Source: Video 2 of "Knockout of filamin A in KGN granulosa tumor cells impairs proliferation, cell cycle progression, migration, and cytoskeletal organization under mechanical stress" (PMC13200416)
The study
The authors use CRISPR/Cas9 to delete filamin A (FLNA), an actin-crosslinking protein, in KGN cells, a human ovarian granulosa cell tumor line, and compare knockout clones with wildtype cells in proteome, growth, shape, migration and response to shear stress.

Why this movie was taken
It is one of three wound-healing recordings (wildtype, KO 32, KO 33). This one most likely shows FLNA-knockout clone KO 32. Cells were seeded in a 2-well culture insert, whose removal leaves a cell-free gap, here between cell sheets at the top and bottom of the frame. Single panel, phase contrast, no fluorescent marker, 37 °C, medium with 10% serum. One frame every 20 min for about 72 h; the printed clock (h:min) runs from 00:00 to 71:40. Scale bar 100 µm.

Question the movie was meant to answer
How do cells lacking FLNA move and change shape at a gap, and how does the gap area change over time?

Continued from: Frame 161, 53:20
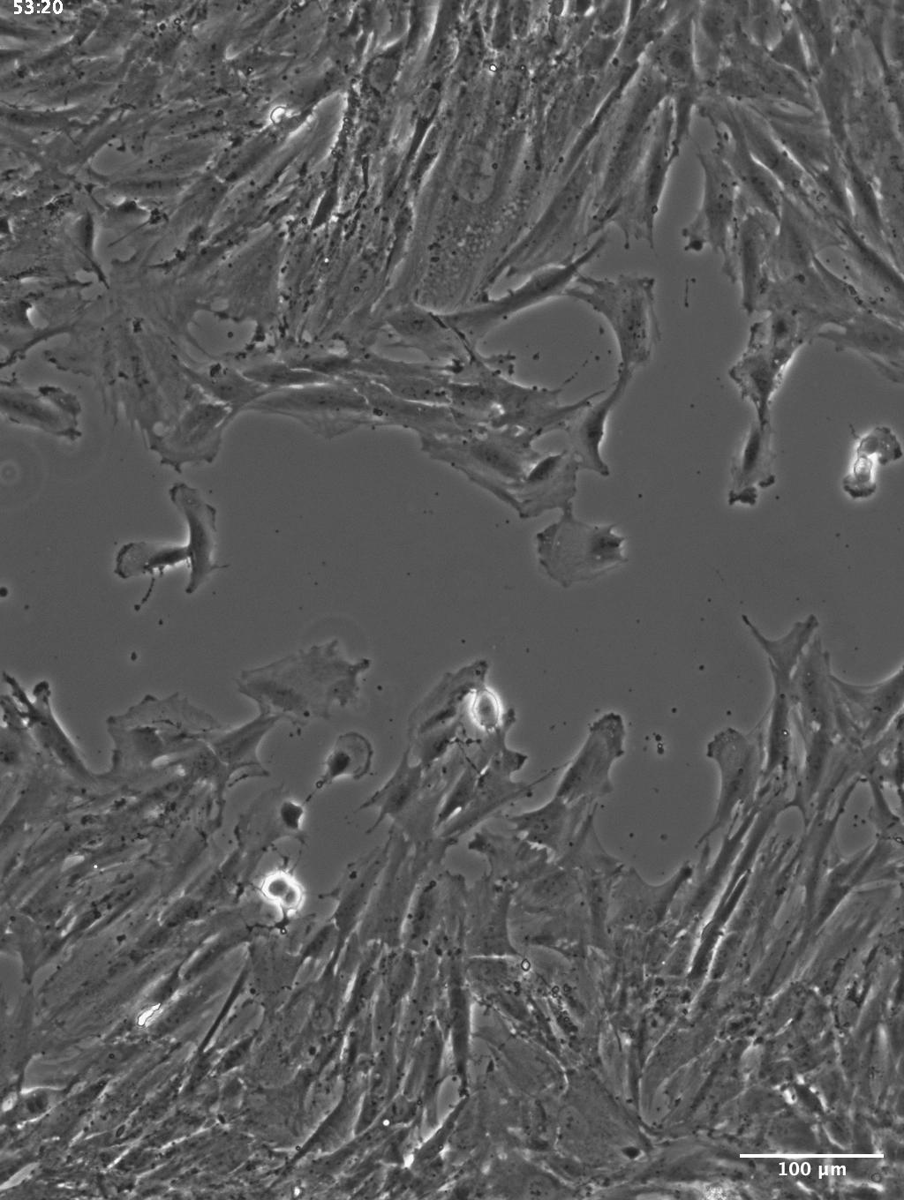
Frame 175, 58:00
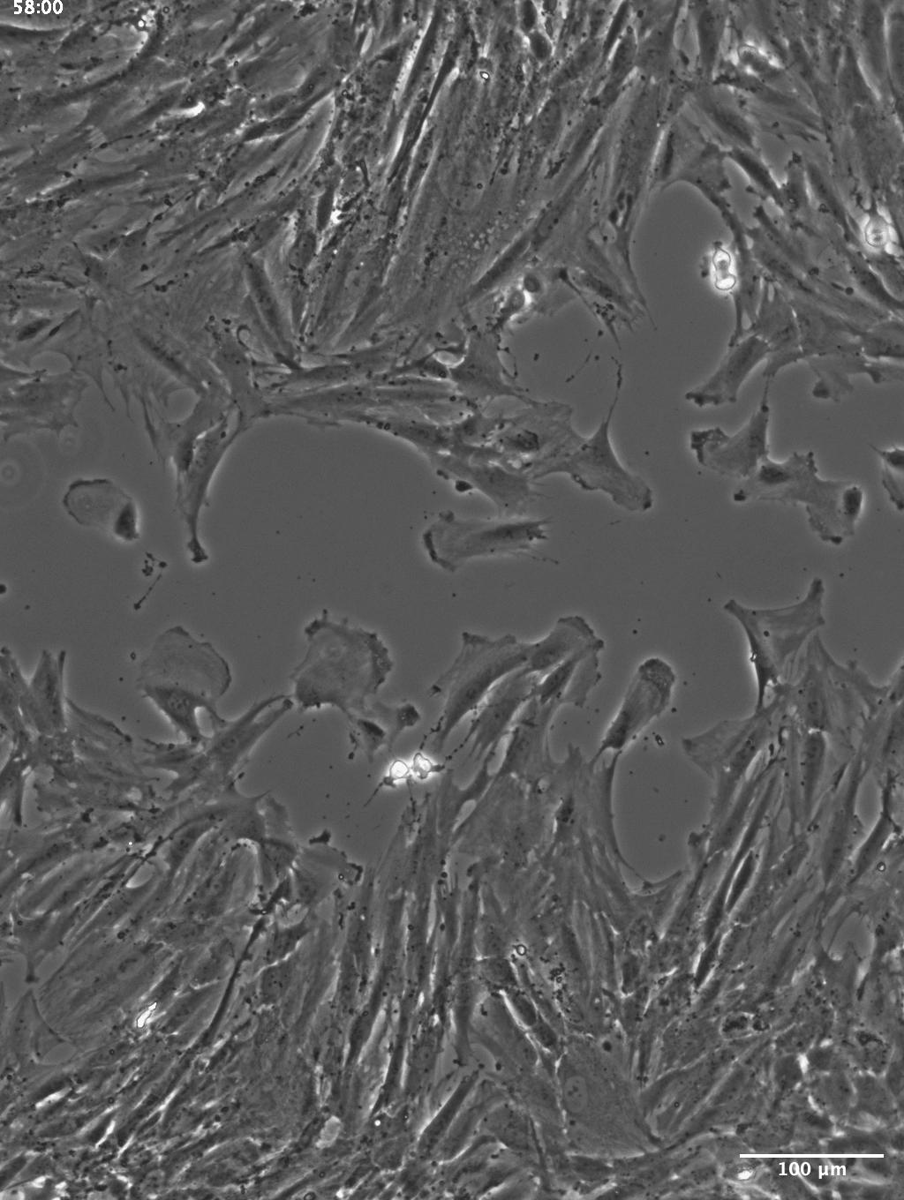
Division now turns back into spreading: most cells that had rounded re-attach and feed the advance. On the central lower leader, the sphere flattens by 54:00 and the front gains about 20-30 µm. The third tip extends about 40 µm on a narrow tail, and a fan farther along gains roughly 45 µm. The upper crawlers' probable daughters also respread into lamellae, supporting mitosis.

The isolated pair in the gap separates. One daughter touches an upper cell by 54:00 and joins that front; the thread to its sister parts after 55:00, and the sister stays alone with a rounded fan.

Cohesion remains temporary. The arch of upper cells that had rejoined the island parts, leaving one crawler with a long, thin tail. The freed lower cell lets go of the central upper group and moves about 65 µm along the gap instead of across it. Opposing cells lie only about 30-40 µm apart in places, without a lasting bridge.

Beside the central leader, a cell becomes two bright bodies by 58:00 on retraction fibres, probably mitosis, and the notch widens again.

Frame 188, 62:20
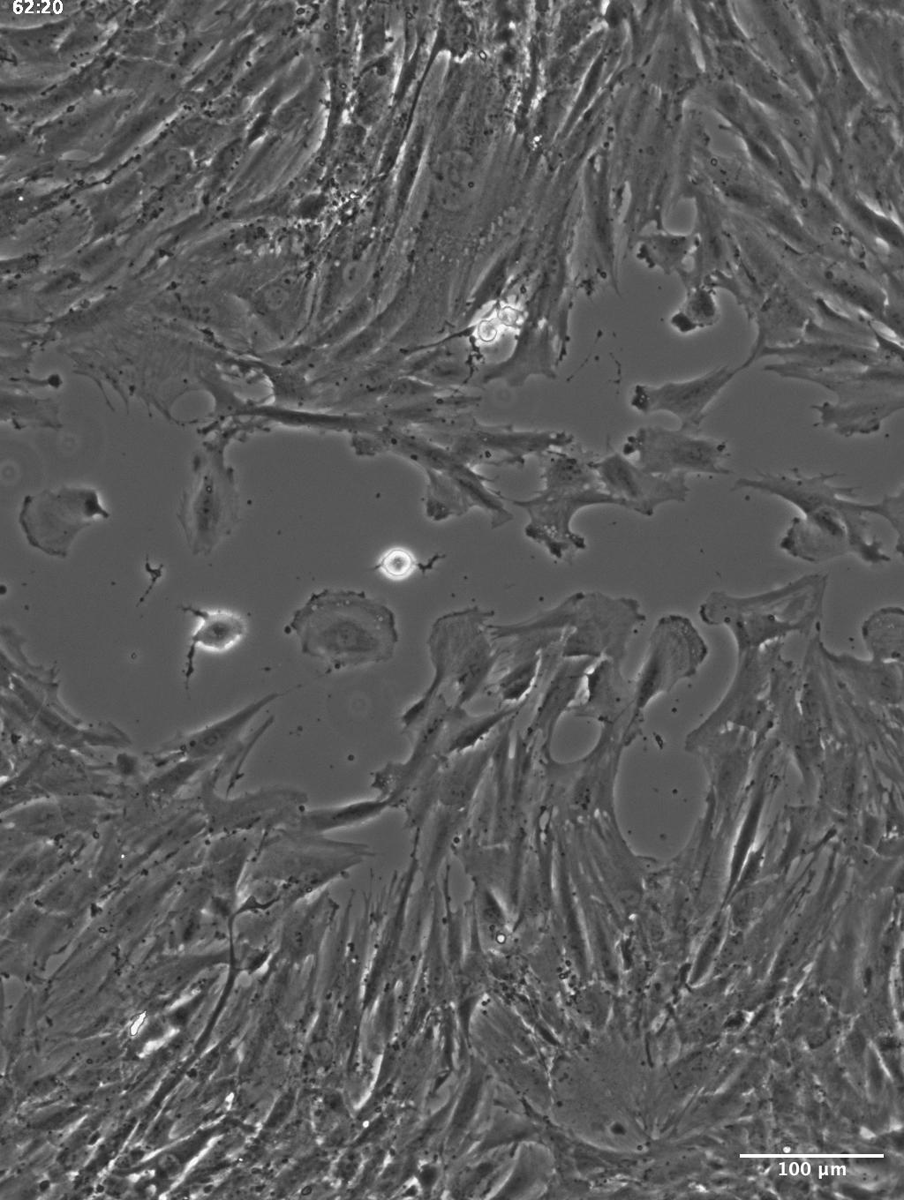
The most advanced lower cells now let go of their sheet, and rounding interrupts their crawling. The two broad fans beside the notch break their tails, the nearer to the central leader by about 60:00 and the other by 61:40. The first keeps a symmetrical lamella, so it holds ground but barely advances; the second contracts and brightens on retraction fibres by 62:20. The lower cell freed at the far flank moves about 60 µm more along the gap, then becomes a sphere within 40 min, probably entering mitosis. Since its tether broke it has crawled roughly 250 µm along the gap but little across it, so persistent motility need not close the space. The notch behind the fans stays bare, so leaving the sheet does not pull followers along.

The bright pairs seen at 58:00 flatten within 40 min into slender or ruffled cells, supporting mitosis. One slender daughter probably stretches across the base of the notch.

Elsewhere the sheets consolidate. The tailed upper crawler retracts its tail and links with its neighbours into a chain that encloses a bare pocket, while its group advances about 30 µm. The lower third tip gains about 30 µm too. Opposing cells are within roughly 20-25 µm in places, without clear contact.

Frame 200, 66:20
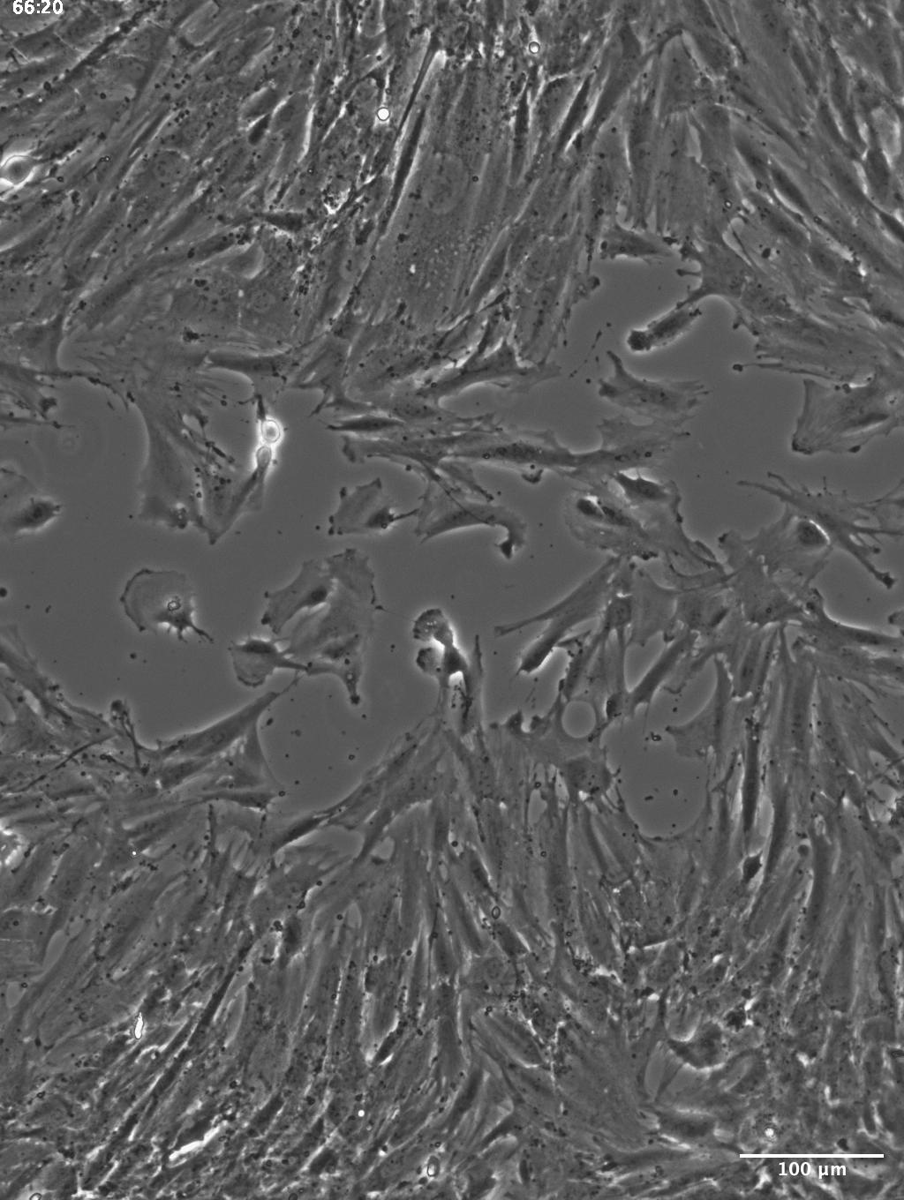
Opposing sheets now hold on to each other at one flank, where the lower third tip and the upper group meet by about 65:00 and stay joined to 66:20. Cells span the gap there over roughly 200 µm, its first lasting bridge. Elsewhere it remains open.

Division helps link the scattered cells. The central sphere is two bodies by 63:00; one daughter crawls to the symmetrical lower fan and the other to the upper group by 64:20. The contracted second fan also splits into two strand-linked cells, so its rounding was probably mitosis. One of them rejoins the first fan, the other spreads alone. An upper sphere at 64:20 likewise becomes two flattening cells by 65:40.

The central lower leader pays a temporary price: it narrows, stretching an arm to the fan, then becomes a bright pair on a retraction fibre by 65:40 and is ruffling by 66:20. Cycling and respreading thus persist late, probably without filamin A.

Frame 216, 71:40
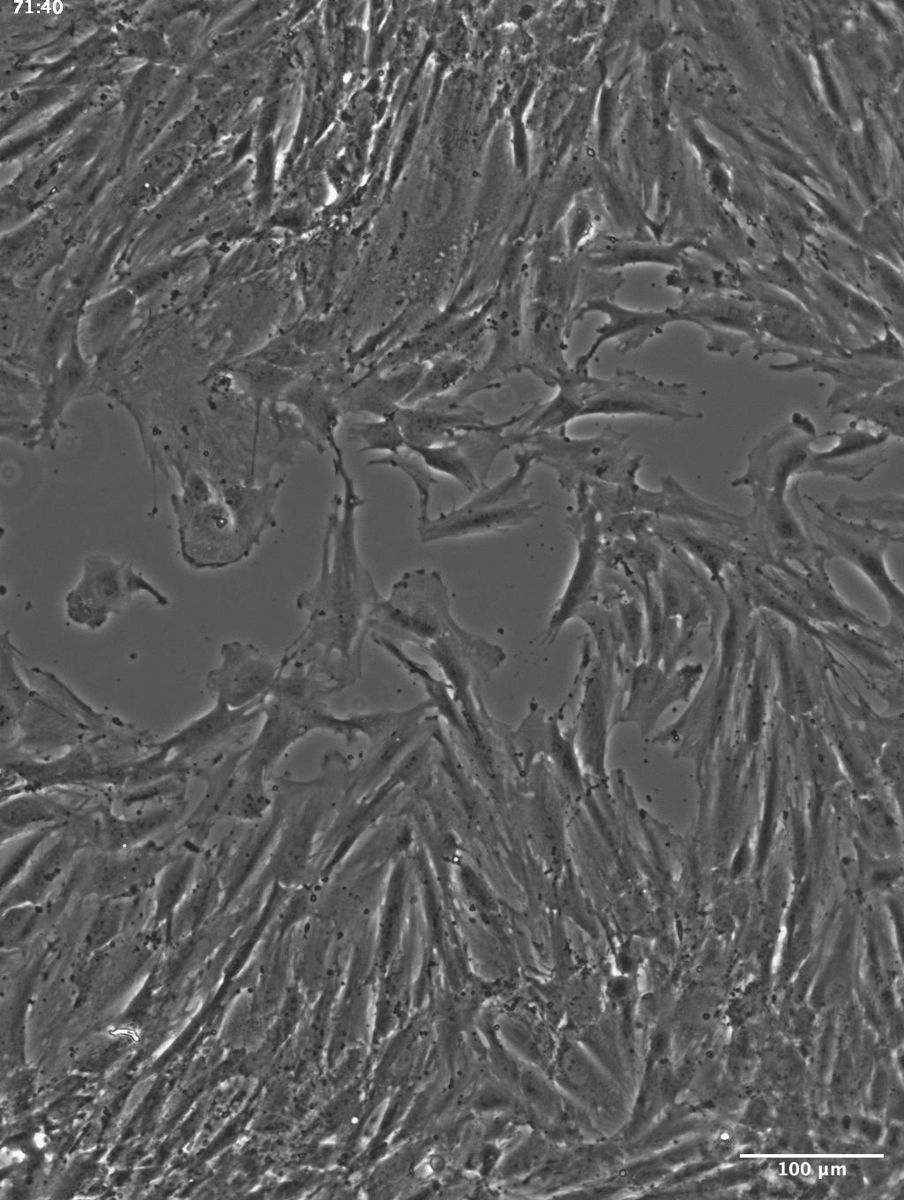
The opposing sheets make a second lasting connection, so the gap breaks into pockets but does not close by 71:40. An upper cell stretches across and meets the fan group by 68:00. The join holds to the end but thins to a stalk, probably because both cells pull on it with myosin, and it shows that contacts between these cells can bear load. The earlier flank bridge also persists. The fan group re-attaches to the lower sheet, which fills most of the notch behind it, so the fans' detachment ended by linking the sheets. The fan cell still alone in the gap touches an upper process by 69:00 but is free again by 71:40, so not every contact holds.

The central leader's probable daughters respread, one with a rounded lamella facing the gap. An upper cell at the far flank is a bright sphere at 68:00 and flattens by about 70:00, probably another mitosis.

Over 72 h these cells crawled, divided and reduced a roughly 500 µm gap to pockets holding about 14% of its area, the widest about 170 µm across. Protrusion and polarity therefore probably survive filamin A loss. In the paper's other recordings, the presumed wildtype gap is almost fully closed by now and the other clone's is about a fifth open, so closure looks slower without filamin A, though this is one field each.

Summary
These cells narrow the gap by repeatedly protruding, anchoring, pulling and releasing, while division adds new crawlers. By 04:20 upper border cells had turned from lying along the margin to pointing across it, and kept a lamella that actin polymerization probably drove. The lower sheet lagged until about 22:00, losing ground when border cells rounded up to divide (14:00-15:20), then led until about 32:40 as a few groups extended while the edge between them stalled. From about 40:00, leaders released their rears and crawled away singly or in pairs; one freed lower cell crawled roughly 250 µm along the gap rather than across it. Several rounded, probably divided and respread within about an hour, giving up traction before regaining it. Opposing cells touched by about 44:20 and parted by 50:00. A lasting bridge formed by about 65:00, and a second, under apparent tension, by 68:00. The sheets are therefore loosely cohesive and mesenchyme-like: cells detach, reconnect and change leaders. At 71:40 the gap remained as separate pockets.

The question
The movie answers this partly. If these are knockout cells, they still polarize, ruffle, crawl and divide (04:20, 14:00, 42:40). Their shapes cycle among spindle, broad fan, tailed crawler and rounded cell, without persistent, widespread blebbing. Closure was steady but incomplete: by segmentation about 68% of the initial bare area remained at 27:20, 37% at 53:20 and 14% at 71:40. In the recording that file order marks as wildtype, about 55-60% remained at 27:20, 1-4% at 53:20 and almost none at the end, and a lasting bridge formed near 30 h; in the other knockout recording about 73%, 38% and 20% remained. Both presumed clones therefore close more slowly than wildtype, but this is one field per line. Crawling and proliferation both contribute, so the difference need not lie in migration. In fibrosarcoma cells, loss of filamin A alone caused no blebbing and little migration change, whereas losing filamins A and B impaired the start of migration (PMC2773003); whether filamin B compensates here is not shown.

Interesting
1. Probable mitoses recur in leaders and isolated cells (14:00-15:20, 27:20-31:00, 51:20-53:20, 63:00-65:40), collapsing a fan, breaking a border or loosening a group. Division may cost traction briefly but supply leaders later. I am fairly sure of mitosis, less of its net effect. Track a histone reporter and compare closure with and without a proliferation block, in both genotypes.

2. Rear release often lags, leaving tethers and fibres (38:40-42:40, 58:00). Neutrophils lacking filamin A polarize normally but fail to retract their rear, with reduced RhoA and myosin activation (PMC3808352), so a similar defect is possible. The presumed wildtype recording also shows a thin tether (near 24:40), so tails alone are not specific to the knockout. The lag is clear, its cause unknown. Measure tail lifetime in wildtype, knockout and FLNA-rescued cells, imaging paxillin and myosin.

3. A very broad, flat cell with a large round nucleus in the upper sheet barely advances, appears to persist from about 14:00 to the end, and looks granular by 53:20. It could be polyploid or senescent; identity over time is moderately sure, its state a guess. Continuous tracking, DNA content and senescence staining would test this, with giant-cell frequency compared between genotypes.

